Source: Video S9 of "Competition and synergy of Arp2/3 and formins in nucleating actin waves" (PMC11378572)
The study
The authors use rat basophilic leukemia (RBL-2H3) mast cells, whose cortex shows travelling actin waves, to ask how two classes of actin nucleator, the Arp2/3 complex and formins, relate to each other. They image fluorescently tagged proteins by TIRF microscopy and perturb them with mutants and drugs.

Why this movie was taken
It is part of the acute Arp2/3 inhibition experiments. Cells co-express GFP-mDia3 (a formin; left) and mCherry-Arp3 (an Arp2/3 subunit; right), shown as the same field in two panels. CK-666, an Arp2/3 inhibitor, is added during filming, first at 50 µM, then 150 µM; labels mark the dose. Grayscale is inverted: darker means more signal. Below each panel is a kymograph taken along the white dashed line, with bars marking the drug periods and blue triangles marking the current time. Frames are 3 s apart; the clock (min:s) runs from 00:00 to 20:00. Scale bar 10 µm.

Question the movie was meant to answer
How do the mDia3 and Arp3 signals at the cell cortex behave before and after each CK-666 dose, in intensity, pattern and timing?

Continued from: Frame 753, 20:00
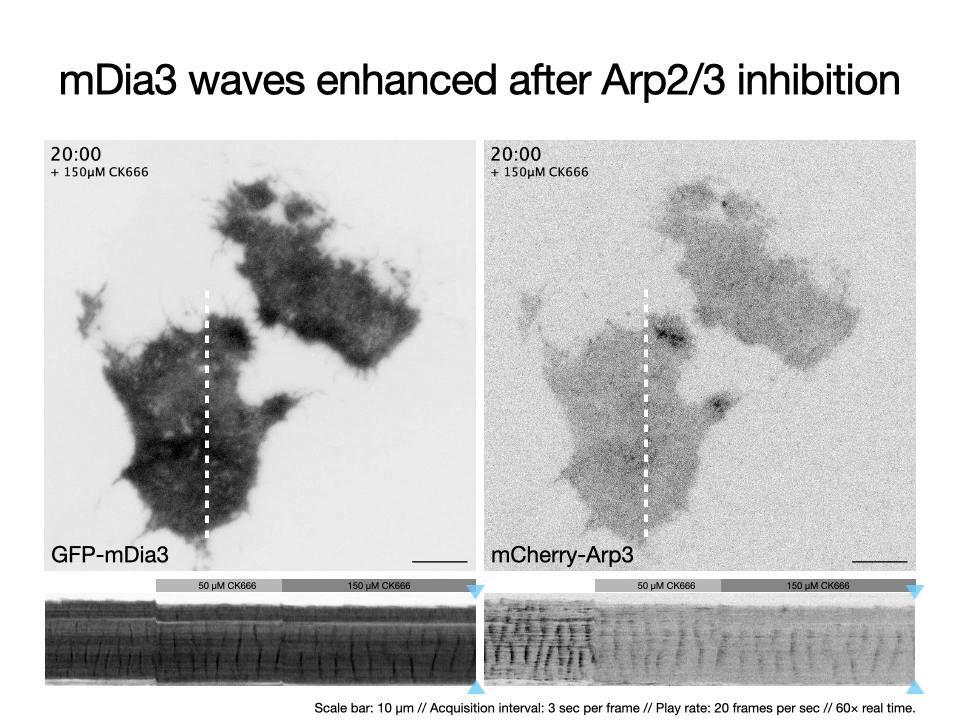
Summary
The mast-cell cortex behaves as an excitable layer: a patch activates, recruits actin nucleators, clears, recovers and fires again. Before drug (00:00–05:00), Arp2/3 assembled in dense fields of puncta that crossed the cells at about 1 µm/s and returned roughly every 33–36 s. Their routes shifted, and two converging fields died where they met (04:00–04:15), as refractory cortex would predict. mDia3 travelled with most passes above a large, even pool, and came first: it typically rose and faded about 5 s before Arp3 peaked at the same place (02:27–02:30, 03:30–03:36, 04:42–04:48).

After 50 µM CK-666 was added at 05:00, dense Arp3 puncta broke up by 05:12 while mDia3 stayed at the cortex. Stronger, slower mDia3 waves then recurred through 50 µM and, from 10:54, 150 µM drug; one can be followed across the cell (18:00–18:30). Arp3 still trailed them as faint, diffuse fields, and stayed clustered at protrusive sites. The formin rhythm therefore does not need dense Arp2/3 assemblies. Both nucleators probably follow a shared upstream Rho-family signal, with branched actin normally restraining formin recruitment and helping set the tempo.

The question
The movie answers this well for pattern and timing, less well for absolute intensity. In intensity, the rise and fall of Arp3 in the waves drops to about 40% of its untreated size at 50 µM and about a third at 150 µM, while that of mDia3 grows by roughly 40% at 50 µM and little more at 150 µM. mDia3's average level hardly changes; small steps at drug additions, with field shifts and a sharpness change, are probably optical. In pattern, Arp3 changes from dense puncta to diffuse haze, and mDia3 from faint patches to clear bands. In timing, the period lengthens in the lined cell from about 36 s to 45 s and then 50–55 s, and in the neighbour from about 33 s to 50–60 s, and mDia3 leads Arp3 by about 5 s at every stage. Waves travel only slightly slower. There is no vehicle control or washout, and only two cells.

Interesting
First, mDia3 leads Arp3 before drug and under both doses. Before drug about seven in ten local Arp3 peaks follow a clear mDia3 rise, against under three in ten by chance. The lead survives inhibition, so the formin does not wait for branched actin; it may read an earlier step of the signal, or its filaments may serve as mothers for branching. I am confident of the order, not the cause. Cdc42 and Rho sensors with faster imaging, and formin depletion, would test this.

Second, the rhythm slows as Arp2/3 is inhibited. The period holds across each dose rather than drifting steadily, which favours a drug effect. Branched actin may speed recovery of the upstream signal. In a companion movie of this study, Cdc42 activity keeps pulsing, more slowly, in a cell whose actin waves are abolished by cytochalasin D. In mitotic RBL cells, PI(3,4)P2 turnover sets the wave period (PMC13281794), so slower lipid recovery is one candidate. Washout, vehicle and an inactive analogue would check this.

Third, Arp3 still follows the waves diffusely and clusters in the neighbour-facing lobe and side protrusion at 150 µM (17:18, 20:00). It may be recruited without branching, or some complexes may resist. CK-666 does not block branching by complexes containing ArpC1B (PMC11316031), an isoform prominent in blood cells (PMC5382316). I am confident of the persistence, not the cause. An actin marker, CK-869 and photobleaching recovery of Arp3 would help.

